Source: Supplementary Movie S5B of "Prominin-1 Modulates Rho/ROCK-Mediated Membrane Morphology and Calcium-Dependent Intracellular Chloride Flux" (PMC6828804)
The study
The authors examine what the five-span membrane protein Prominin-1 (Prom1) does in cultured cells, looking at cell shape, Rho/ROCK signalling and intracellular chloride.

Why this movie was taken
It is one of three matched conditions (DMSO control, Y-27632, C3). Here wild-type mouse embryonic fibroblasts were treated with the ROCK inhibitor Y-27632 (20 µM, 2 h) while being loaded with MQAE, a chloride-sensitive fluorescent dye. Chloride quenches MQAE, so its brightness varies inversely with intracellular chloride. The calcium ionophore A23187 (5 µM) was added at time 0 to provoke calcium uptake. Single greyscale panel, confocal microscope, no transfected marker. 16 frames; the paper gives 1 min intervals up to 15 min after ionophore for this assay, which fits the frame count, but no clock is printed. Scale bar 10 µm. The structures inside the cells are not labelled.

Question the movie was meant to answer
In cells treated with the ROCK inhibitor, does MQAE fluorescence change over time after the calcium ionophore, and if so how?

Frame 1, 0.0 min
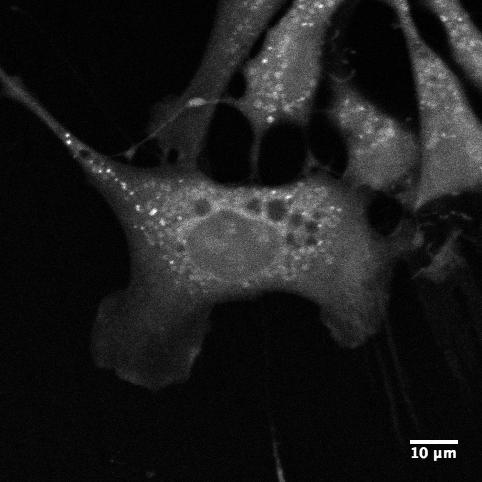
These mouse embryonic fibroblasts keep cytosolic chloride at a level set by transporters that load it, such as NKCC1 and anion exchangers in many cell types, and by channels that let it leak down its electrochemical gradient. A23187 carries calcium across membranes, and in other cells a calcium rise opens calcium-activated chloride channels such as TMEM16A. Net chloride exit would unquench MQAE and brighten the cells; entry would dim them. ROCK normally drives myosin II contraction and stabilises actin, so blocking it beforehand asks whether the chloride response depends on this pathway.

At time 0 the cells are dye-loaded, giving the baseline. The central cell looks poorly contracted, with two broad, thin lamellae, a long tapering process and arched edges between its attachments, as expected with weak ROCK activity, though no untreated cell is here for comparison. MQAE fills its cytoplasm and nucleus; the lamellae are dimmer probably because they are thin, not because they hold more chloride. Bright puncta around the nucleus and along the process are probably vesicles that have concentrated dye, while round dye-excluding bodies beside the nucleus may be vacuoles or lipid droplets. Brightness differs between neighbours, so each cell must be judged against its own start.

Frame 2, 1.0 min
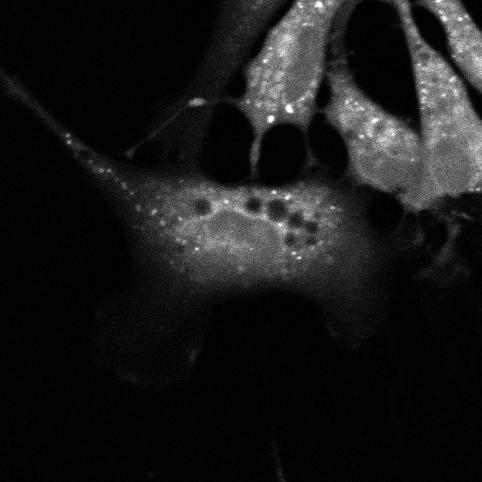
The cells show no chloride response that can be read yet. The central fibroblast's thin lamellae and the fine fibres on the substrate fade almost to background, while its nucleus and the neighbours' cell bodies brighten by roughly an eighth to a quarter. Chloride exit should brighten MQAE throughout a cell's connected cytoplasm, and entry should dim it; instead the central cell's nucleus brightens and its perinuclear cytoplasm holds while its flat margins darken. The simplest explanation is that the confocal plane now lies higher, perhaps disturbed by adding the ionophore, so it misses the flat parts and cuts through thicker cell bodies.

The two neighbours that now seem to meet may likewise be sectioned where they are broader, though some real swelling or rounding cannot be excluded. The central cell's faint lamellar outlines stay in place, so it has not visibly retracted despite the expected calcium load. That fits weak ROCK-driven contractility, but one minute is too short to establish it.

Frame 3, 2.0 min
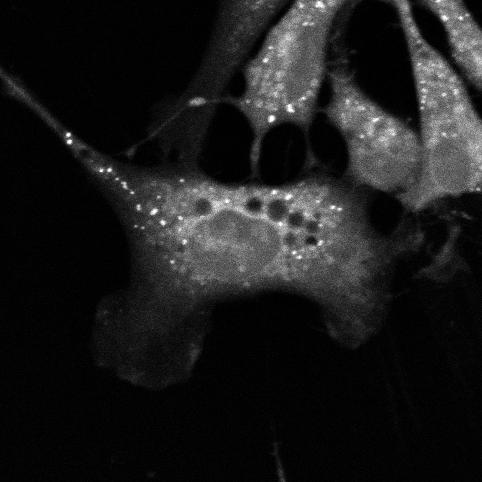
The fibroblasts still show no shared chloride response. In the central cell MQAE rises by about a fifth in the bright perinuclear band and comes back in the lamellae, but the nucleus stays level and the neighbours' bodies dim slightly. The fine substrate fibres reappear with the lamellae. They are probably retraction fibres, membrane tubes that could hold dye themselves, so their return alone does not exclude a chloride change; but a thin layer fading and returning while thick nuclei do not follow fits an optical section dropping back toward the substrate. This supports the earlier focus explanation for the fading at 1 min and weakens the swelling alternative, since the two touching neighbours look slightly more separate again.

The central cell's two lamellae return with nearly the same outlines and its arched edge stays put, so it has kept its adhesions and has not contracted, as expected if ROCK inhibition limits myosin-driven tension. The vesicle-like puncta along its process are sharper but in nearly the same places, so their brightening probably reflects focus rather than new dye uptake. The dye-excluding bodies also keep roughly their size and arrangement, with no sign of vacuole swelling.

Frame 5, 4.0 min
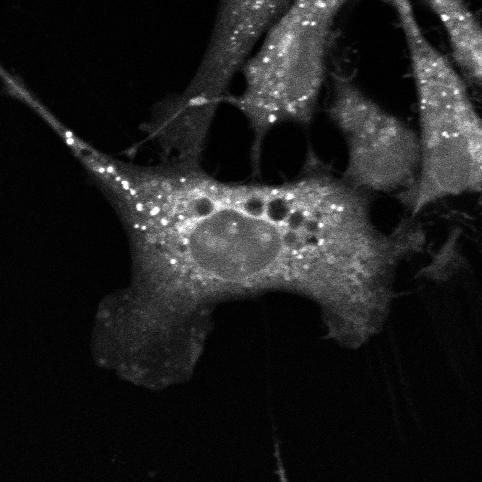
The fibroblasts still give no cell-wide brightening or dimming that would mark a shared chloride change. In the central cell, the cytoplasm around the nucleus and the vesicle-like puncta brighten over these two minutes, while the nucleus does not brighten but gains a crisp border and internal spots, possibly nucleoli. Small ions such as chloride pass through nuclear pores, so a cytosolic fall in chloride should unquench nuclear MQAE too. The split fits a sharper, lower optical section better, perhaps with some dye held by perinuclear membranes.

The neighbours agree: the thin cell behind shows more puncta, the rounded cell beside it dims, and the substrate fibres and fine spikes on the lamella become clearer. The bridge joining the central cell to the neighbour above fades and looks narrower, either because it hangs above this plane or because it is truly thinning.

The lamellae and arched edge hold their outlines, so four minutes of ionophore has produced no visible contraction.

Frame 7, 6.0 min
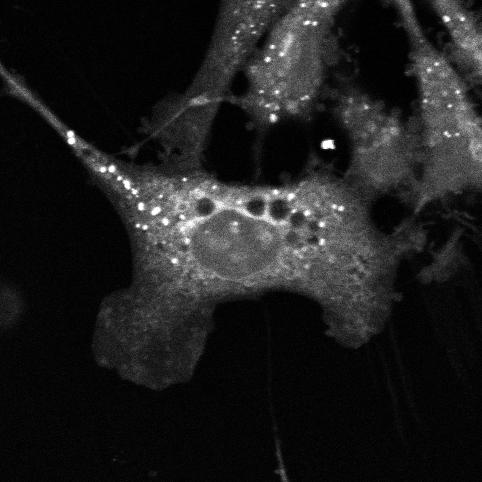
The fibroblasts now start to bleb. Small rounded, dye-filled knobs appear by 5 min on the edges of the rounded neighbour and the tapering cell beside it, and by 6 min they crowd both margins and fill much of the gap between these cells. The central cell grows only a few, with a knob at the right lamella's side where a fine spike had been. Blebs form where membrane detaches from cortical actin. Calcium load probably drives this, since in other cells it activates calpain, which cuts membrane–cortex linkers, and disrupts membrane lipids. ROCK-driven pressure usually powers blebbing, so here inhibition may be incomplete, or weakened attachment and swelling may suffice.

The same two neighbours dim in cytoplasm and nucleus alike, the central cell only modestly. That pattern would fit chloride entry, but bleaching, dye loss or focus could also explain it. The central cell's lamellae and arched edge still hold, so it has not contracted.

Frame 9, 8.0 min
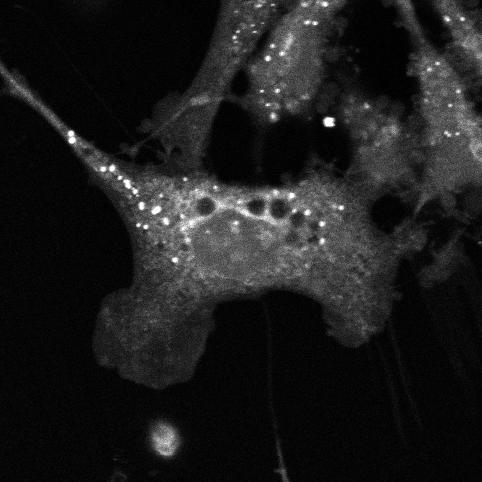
The fibroblasts keep blebbing, but they still show no clear chloride response. Rounded knobs continue to crowd the facing margins of the neighbours, and some beside the elongated cell look larger and paler, with no general retraction. In other cells, a rebuilt cortex and ROCK-driven myosin pull blebs back within a minute or two, so their persistence fits weak ROCK activity or calcium damage to the cortex, though individual knobs cannot be followed securely at this interval.

In the central cell, cytoplasm around the nucleus dims more than the nucleus itself, and the nuclear border blurs. Chloride entry should quench both compartments. The substrate fibres stay visible or sharpen while the bridge to the neighbour fades, so a slightly lower optical section, clipping the nucleus's underside, is more likely; bleaching may contribute.

Its lamellae, arched edge and dye-excluding bodies hold their shapes, so eight minutes of ionophore has caused neither visible contraction nor vacuole swelling.

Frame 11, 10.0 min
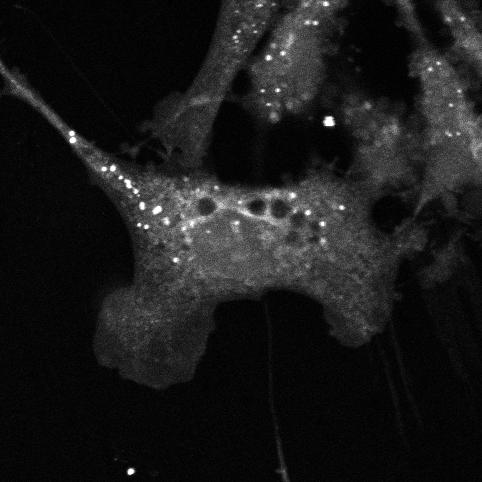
The fibroblasts still show no cell-wide chloride change ten minutes into ionophore. In the central cell, MQAE dims by about an eighth in the perinuclear cytoplasm and its bright membrane-rich band, while the nucleus loses only about a twentieth and its border almost merges with the cytoplasm. Away from its neck, the left lamella keeps its signal. Chloride entry should quench these connected compartments together, so a continued small focus drift, some bleaching or dye leaving perinuclear membranes fits better. Two passing bright areas on that lamella, a sharp one near its tip at 9 min and a soft round glow over its neck at 10 min, are most likely one drifting body, not local chloride loss.

Blebs remain along the neighbours' margins with no obvious wave of new ones or retraction, so the cortex has probably settled into a damaged or weakly contractile state rather than cycling. The strand joining the central cell to the neighbour above grows fainter and blurrier, probably from focus. Lamellae, arched edge and dye-excluding bodies hold, so adhesion outlasts the calcium load.

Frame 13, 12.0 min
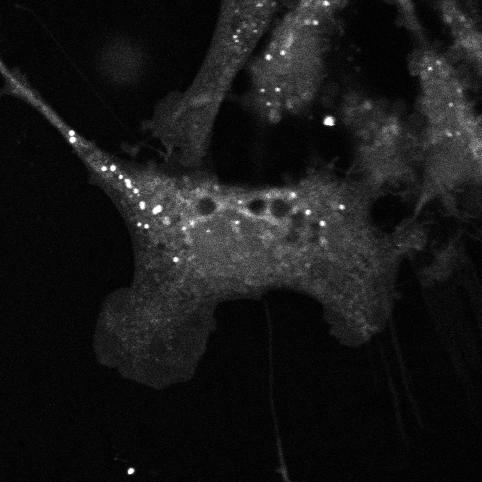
The fibroblasts keep their shape, but MQAE now falls in nucleus and cytoplasm together. In these two minutes the central cell's nucleus loses a little over a tenth of its signal and its cytoplasm, perinuclear band and lamellae about a seventh to a sixth; the blebbed neighbours lose about an eighth. A fall shared by connected compartments is what chloride entry would give. Bleaching or dye leakage would give it too, and the thin elongated neighbour dims far less. The fibre on the substrate fades by about a sixth, but it is probably a dye-filled retraction fibre, so it is not a chloride-free reference. Without a calibration at the end, chloride entry and dye loss cannot be separated. The dye-excluding bodies clustered at one end of the nucleus lose contrast, while three along its upper margin stay sharp, as a lower section would show.

The bright puncta along the tapering process keep almost the same order and spacing. Vesicles in healthy fibroblasts often move several micrometres per minute on microtubules, so these are probably tethered or stalled. Calcium overload can disrupt microtubules, but these puncta were already nearly still in the first minutes, which argues against the ionophore as sole cause.

Blebs, lamellae and the arched edge persist, again without contraction.

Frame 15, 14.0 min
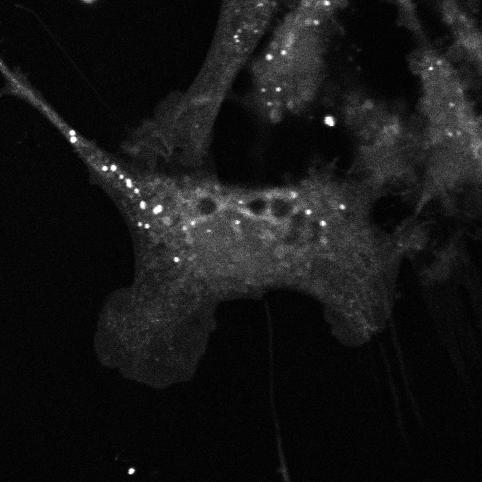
The fibroblasts go on losing MQAE signal while holding their shape. In the central cell, nucleus, cytoplasm and perinuclear band each fall by about 8–10% over two minutes, and the blebbed neighbours fall about as much; the thin elongated neighbour loses only a few per cent. Chloride entry would dim nucleus and cytoplasm together like this, but so would bleaching or dye leakage, and the fibre on the substrate fades too. Nothing brightens as net chloride exit would predict.

The elongated neighbour's ragged margin seems filled in where dark gaps lay at 12 min. The extra signal is a smooth disc about as wide as the round body that sat on this spot at 13 min, and the margin's fine strands still show through it. It is therefore probably that body floating just out of focus, not lamellar spreading.

The central cell's lamellae, arched edge and puncta stay in place, and three dye-excluding bodies remain distinct while the cluster at the nucleus's end is faint. The cell stays attached and uncontracted despite the expected calcium load, consistent with weak ROCK-driven tension. The neighbours' blebs also persist without visible retraction, so their cortex has not pulled the membrane back.

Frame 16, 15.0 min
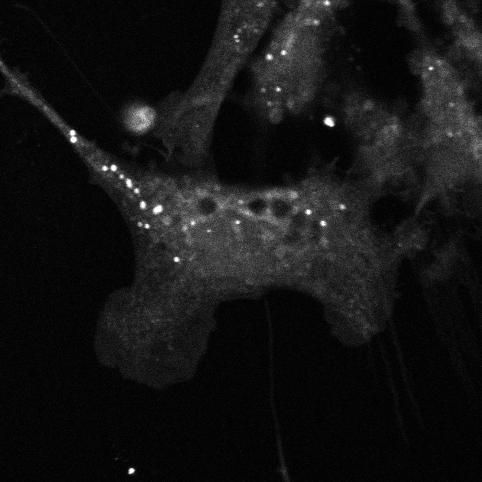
The fibroblasts end the 15 minutes with MQAE still falling. In the last minute the central cell loses about a tenth of its signal in nucleus, cytoplasm and lamellae together. Its nucleus has now lost roughly a third of its 4 min signal and its cytoplasm about half; the blebbed neighbours are also well below their starts. Net chloride exit would have brightened the cells, so no large exit shows. The fall fits chloride entry, but bleaching, dye leakage or a lower optical section could each contribute: the substrate fibre and the puncta fade too, while the thin elongated neighbour still sits near or above its starting level. Whether ROCK inhibition changed the response needs the DMSO movie; calcium itself was not measured.

The elongated neighbour's ragged margin and the dark gaps beside its base are visible again, with a bright round body, perhaps a loose bleb or dead cell, now just beside them. Its passage explains the transient glow there.

The neighbours' blebs persist. The central cell's lamellae and arched edge hold, as do three dye-excluding bodies, although the cluster at the end of its nucleus is now hard to see. Adhesion is sustained without visible contraction.

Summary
Chloride-loading transporters and chloride leak together set chloride in these fibroblasts. If the ionophore's calcium opened calcium-activated chloride channels, net exit would unquench MQAE and brighten the cells. In mouse fibroblasts a calcium ionophore also activates RhoA and ROCK (PMC11548655), so ROCK inhibition tests whether the response needs that pathway.

The first minutes mix biology with focus: lamellae and substrate fibres faded together at 1 min and returned by 2–4 min. The central cell's perinuclear cytoplasm brightened until about 4 min; its nucleus rose only at 1 min. From 5–6 min the neighbours blebbed, and their blebs persisted to 15 min. MQAE then fell in most cell bodies to the end. From 4 to 15 min the central cell's cytoplasm lost about half its signal and its nucleus about a third. The thin elongated neighbour instead brightened until 8–10 min and ended near or above its start. The central cell's lamellae and arched edge kept their outlines, so it stayed attached without visible contraction. Three dye-excluding bodies stayed distinct while the cluster at the nucleus's end faded, and the nuclear border blurred, suggesting a sinking optical section.

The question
Yes, MQAE fluorescence changes: after an uneven early rise, it falls substantially in most cell bodies, with no sustained brightening. The matched movies go the other way. The DMSO cell first dims, then ends brighter than it began (nucleus about a fifth, cytoplasm about two fifths), and the C3-treated cells brighten three- to fourfold. So the late rise expected from net chloride exit is missing under Y-27632, which fits a ROCK requirement, though C3, which blocks Rho upstream, did not abolish it. This is one field per condition, with focus shifts and no chloride calibration. The fall itself could be chloride entry, bleaching, dye leakage or focus; bleaching or leakage alone would need to be stronger here than in the matched movies, or masked there.

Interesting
1. Neighbours blebbed heavily despite Y-27632, while the spread central cell made few blebs. Smaller numbers of edge buds also appear in the DMSO movie, so the inhibitor is not needed for them. Calcium may weaken membrane–cortex attachment without strong ROCK activity. Blebbing is certain; the cause is not. Image membrane and actin dyes with calpain inhibitors or blebbistatin, check phospho-myosin, and include calcium-free controls.

2. Strands joining the central cell to its neighbours were visible at 0 and 2 min but had largely disappeared by 12 min, although substrate fibres remained visible. The longer strand faded gradually from its middle rather than snapping, so it probably lies above the plane; calcium-dependent severing remains possible. Confidence is low to moderate. Z-stacks with a membrane marker would decide.

3. Bright puncta in the tapering process kept their order and dimmed less than the cytoplasm. They may be stalled lysosomes or other dye-trapping vesicles. Limited movement is fairly certain, identity is a guess. Co-label with LysoTracker, image microtubules, and track faster before and after ionophore, with and without Y-27632.

